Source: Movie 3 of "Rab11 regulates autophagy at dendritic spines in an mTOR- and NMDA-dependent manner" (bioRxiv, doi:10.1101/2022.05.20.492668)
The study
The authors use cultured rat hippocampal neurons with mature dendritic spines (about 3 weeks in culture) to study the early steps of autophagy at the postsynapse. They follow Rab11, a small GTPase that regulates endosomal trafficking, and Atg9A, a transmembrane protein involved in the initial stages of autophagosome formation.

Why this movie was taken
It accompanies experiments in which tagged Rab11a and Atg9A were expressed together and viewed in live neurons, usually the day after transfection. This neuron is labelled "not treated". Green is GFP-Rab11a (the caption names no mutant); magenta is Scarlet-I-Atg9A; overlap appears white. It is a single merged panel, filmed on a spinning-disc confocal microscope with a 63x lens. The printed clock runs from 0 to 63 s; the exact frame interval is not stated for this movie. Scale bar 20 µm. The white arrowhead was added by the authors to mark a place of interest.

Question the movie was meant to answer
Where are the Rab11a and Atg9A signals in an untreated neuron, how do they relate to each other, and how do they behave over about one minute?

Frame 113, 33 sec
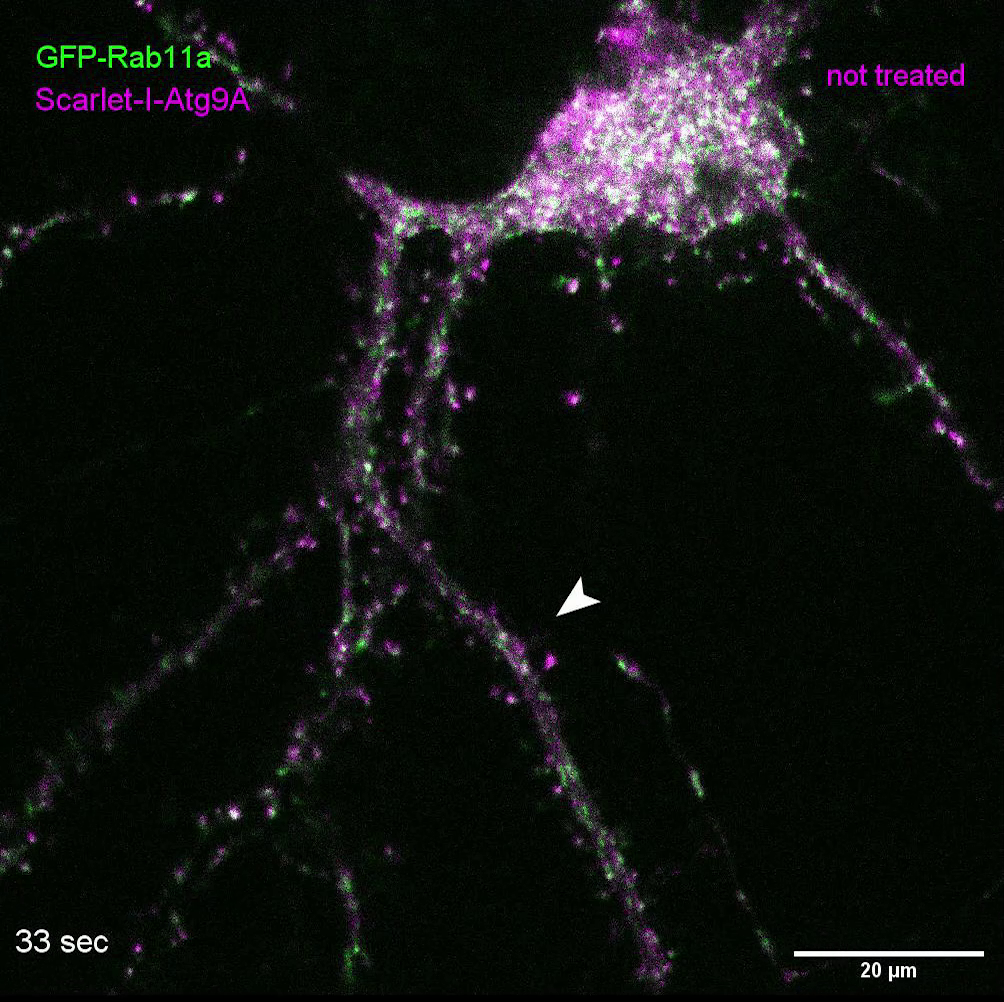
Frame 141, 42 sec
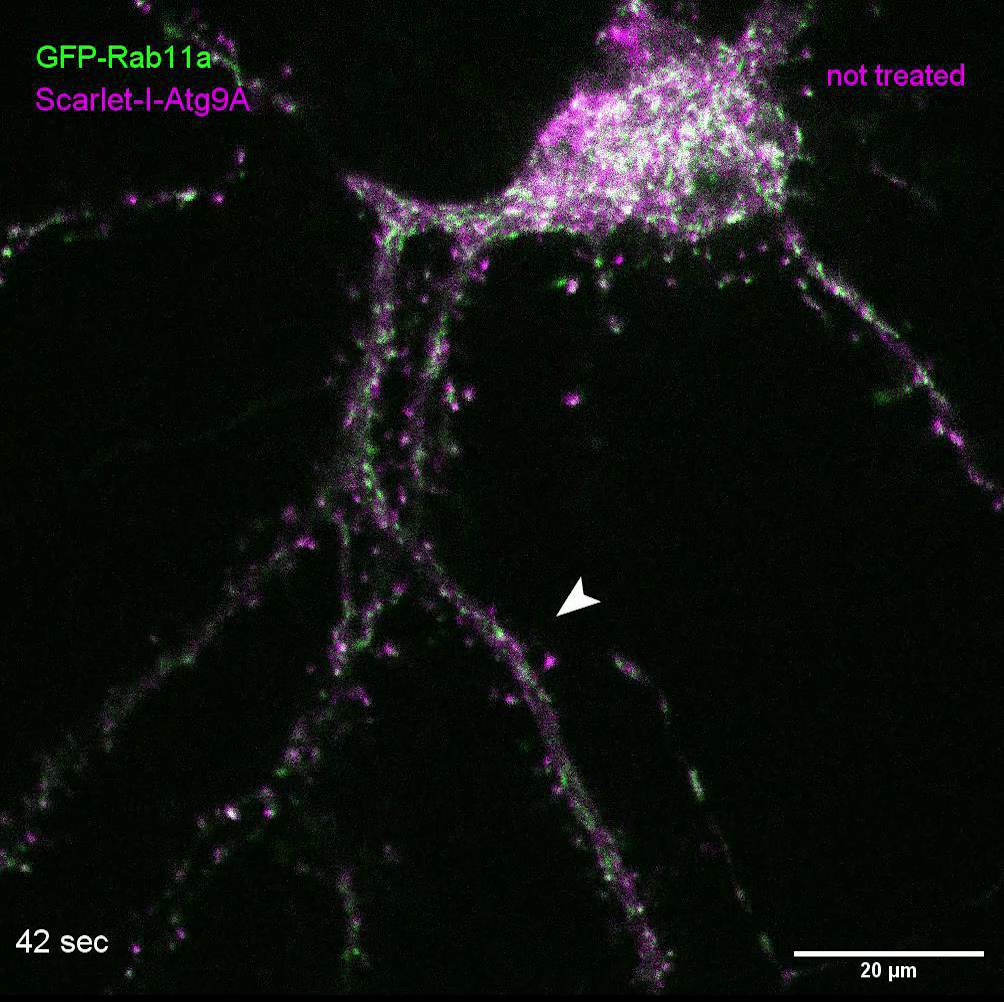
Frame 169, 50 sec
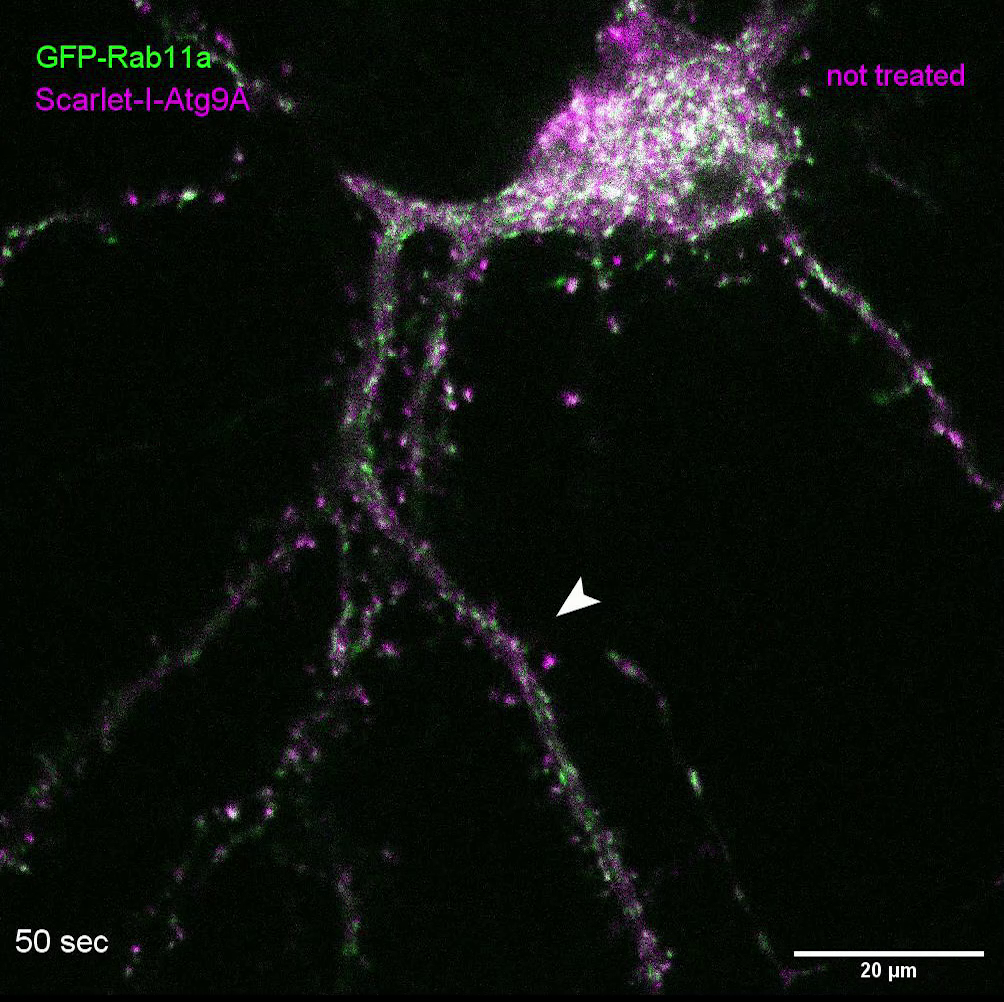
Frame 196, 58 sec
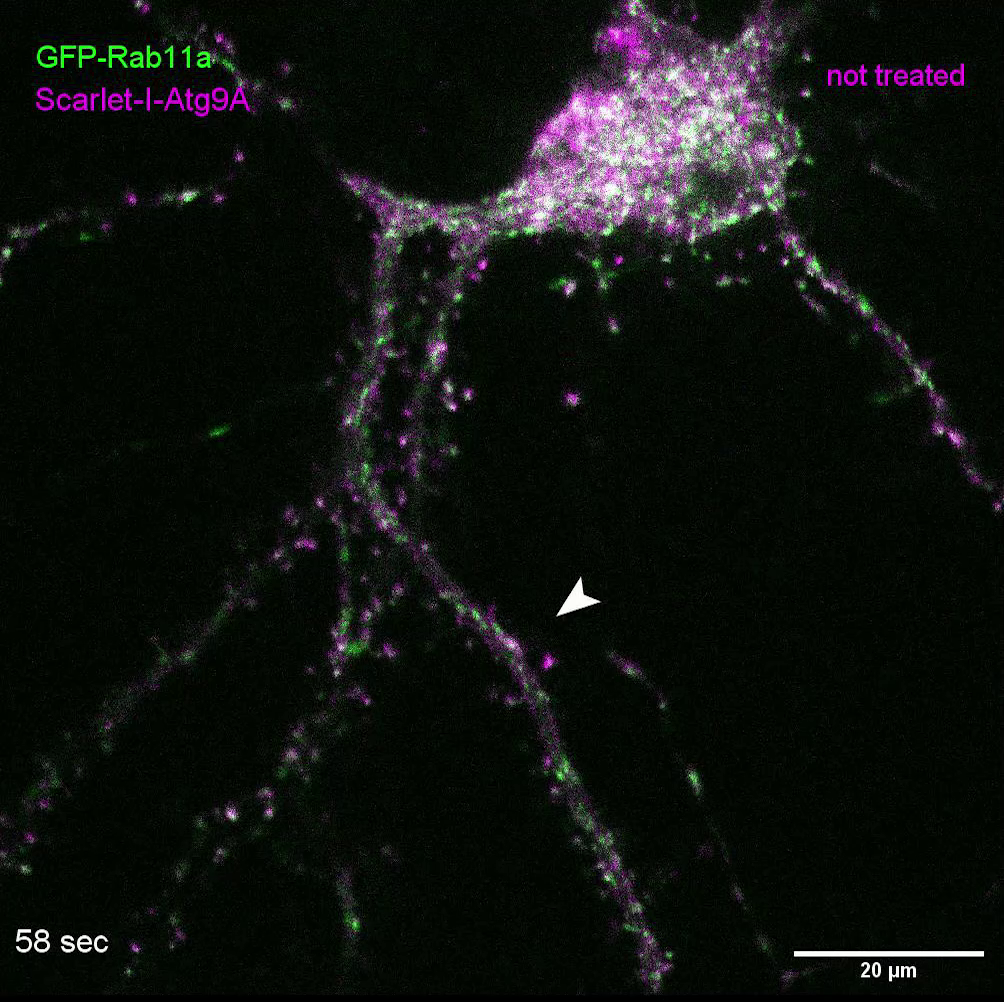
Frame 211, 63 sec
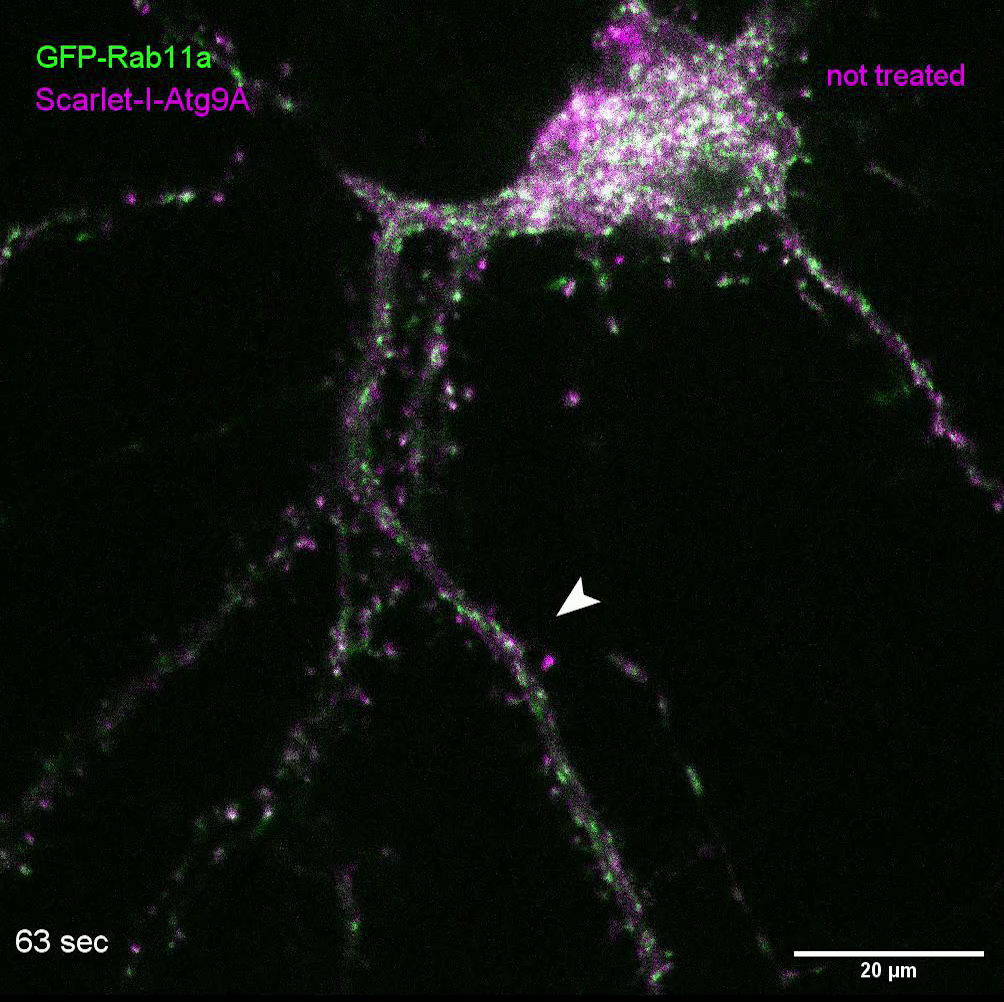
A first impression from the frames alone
A bright Rab11a carrier crosses the field at about 6-7 µm/s with no detectable Atg9A. Seen: a Rab11a streak just below the soma at 50 s lies beyond the paired dendrites by 57-58 s and near the field edge by 61 s, on one line, with only Rab11a signal. On the printed clock and scale bar this is roughly 6-7 µm/s. Known: this is fast for microtubule motors and well above the roughly 0.5 µm/s average cited in the notes for a recycling-endosome cargo in axons. Inference: a Rab11a class without Atg9A may use a privileged fast route, probably in an axon. The alternatives are linking of several carriers into one, a wrong time scale, or very dim Atg9A. If the channels were taken one after the other, Atg9A on this carrier should appear displaced along the line, not absent.

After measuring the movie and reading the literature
A fast Rab11 carrier, poor in Atg9A
In one neuron, one Rab11 carrier really does race along a thin nerve process in about ten seconds, at roughly 4 or 6.5 µm/s depending on which of the authors' two conflicting length scales is right, and it seems to carry a little Atg9A rather than none: a faint red signal runs just ahead of it, where a later red exposure would show it.

Tests that cannot be run on these files come first: there is no axon marker, no motor or microtubule disruption, no GFP-only leakage control and no acquisition metadata. The one other untreated neuron did not confirm the event. What follows is one clear carrier and one faint one, on one neurite of one neuron.

Rab11 marks recycling endosomes. The first reader saw one Rab11a spot cross the field along a thin smooth process and thought it lacked Atg9A.

The movement is real. Every image is stored twice, so the movie holds 106 images 0.6 s apart. The kymograph shows one straight line, about 37 pixels per image, recovered by a line search far above time-shuffled copies. A fainter carrier had used the same path.

The speed is less certain. The printed bar gives 6.5 µm/s. The Methods' 68 nm pixel, stated for a sister assay whose movie carries the same bar, gives 4.2 µm/s. Spot widths favour the smaller pixel. Both values lie within the 3-7 µm/s published for dense-core vesicles in mature axons (PMC6128875), so no privileged route is needed. Published Rab11-linked BACE1 cargo averages about 0.55 µm/s.

"No detectable Atg9A" does not hold as stated. Across the movie red matches the next green image better than the previous one, so red was exposed later, and Atg9A on a fast carrier should appear ahead of it. In the Atg9A movie there is no signal at the carrier or half a step behind, but there is a faint one half a step ahead (0 of 75 time-shifted controls as high). It is seen at about half of eight positions. Its ratio to Rab11, 0.13, is well below the median of 0.88 and the 5th percentile of 0.27 for stationary puncta; the carrier is Atg9A-poor. GFP leakage is unlikely to explain it, since the brightest Rab11-only spots show a ratio of 0.02 or less, though few sites support that bound. The same test on the fainter carrier was inconclusive. So a Rab11 class without Atg9A is not shown.

Motor transport and axon identity are inferred from speed and shape. If this is the cell's own axon, outward movement would contrast with the mostly inward Rab11 traffic reported in mature axons (PMC5779230), but the origin of the process is not resolved.

The source paper measures spine mobility and overlap, and in the text and figures I examined does not report this. Raw two-channel stacks with timestamps and pixel size, a GFP-Rab11a-only neuron and an axon marker would settle what remains.

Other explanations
1) Several slower carriers linked together: rejected by the line and shuffle controls; 0.03.
2) Clock too fast: disfavoured; 106 images in 63 s fits 2 x 300 ms and the colour lag agrees; 0.04.
3) Printed length scale too large: live and perhaps likelier than not, giving about 4.2 µm/s; 0.6.
4) No Atg9A, the displaced red being GFP leaking into the later red exposure: leakage would be displaced too, and red tracks green brightness over the 8 events (r = 0.68), which fits leakage as well as real cargo. Disfavoured because bright stationary Rab11-only sites show 0.02 or less against 0.128 ± 0.034; 0.12. Pure chance 0.05.
5) A separate Atg9A carrier running a fixed half-step ahead: 0.08, given the movie-wide red lag.
6) Red at the carrier in the merged movie: not Atg9A; matched in blue and absent in Movie 4, most likely video colour compression.
7) A labelled process of another cell: not excluded.

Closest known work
Nearest: PMC6128875 (passages opened): BDNF dense-core vesicles in mature cortical axons, anterograde 4.46 ± 0.07 µm/s, often 3-7. Same speed, different cargo. What is left as new: a GFP-Rab11a carrier at that speed, with its low Atg9A content; n = 1.
PMC5779230 (passages opened): overexpressed Rab11a enters mature axons but moves mostly retrogradely and more slowly than in dendrites. Same protein and overexpression; direction differs only if our neurite is this cell's axon. They imaged at 1 frame/s in 30 µm windows, where this carrier would span 5-8 frames (inference).
PMC4031619 (passages opened): BACE1, shown to travel with Rab11 endosomes, averages 0.53-0.56 µm/s in hippocampal axons; about 8-12 times slower.
PMC5132087 (passages opened): axonal BACE1 averages 1.3-1.4, maximum 2.45 µm/s.
PMC5702059 (passages opened): Rab11 excluded from mature CNS axons.
PMC11864627 (passages opened): the authors' later summary; no speed found. The peer-reviewed version itself was not found in the search.
PMC6160451, PMC4991497 (search results only): Atg9A vesicles made by AP-4 or from Rab11 reservoirs; leads only.

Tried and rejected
Came out against or undecided: Movie 2 line search (70.7 against shuffles up to 70.7, static structures saturate it); the fainter carrier's Atg9A test (excess ahead and behind); single-position Atg9A signal negative in 3 of 8 events; the maximum over all lags only just above null (3.56 against 3.21). I saw the ahead-of-carrier signal before fixing the lag; the movie-wide red lag and the fixed 18 px test with behind and same-place controls were done afterwards, on the same data.
Rejected: same-place red in the merged video; a same-place Atg9A test, which would wrongly give "absent". Automatic tracking in dense dendrites is unreliable. Lower-right thin neurite: only slow objects. Spot width as a scale: suggestive only.
Cannot be run here: an axon marker, microtubule disruption, a GFP-Rab11a-only control and acquisition metadata.

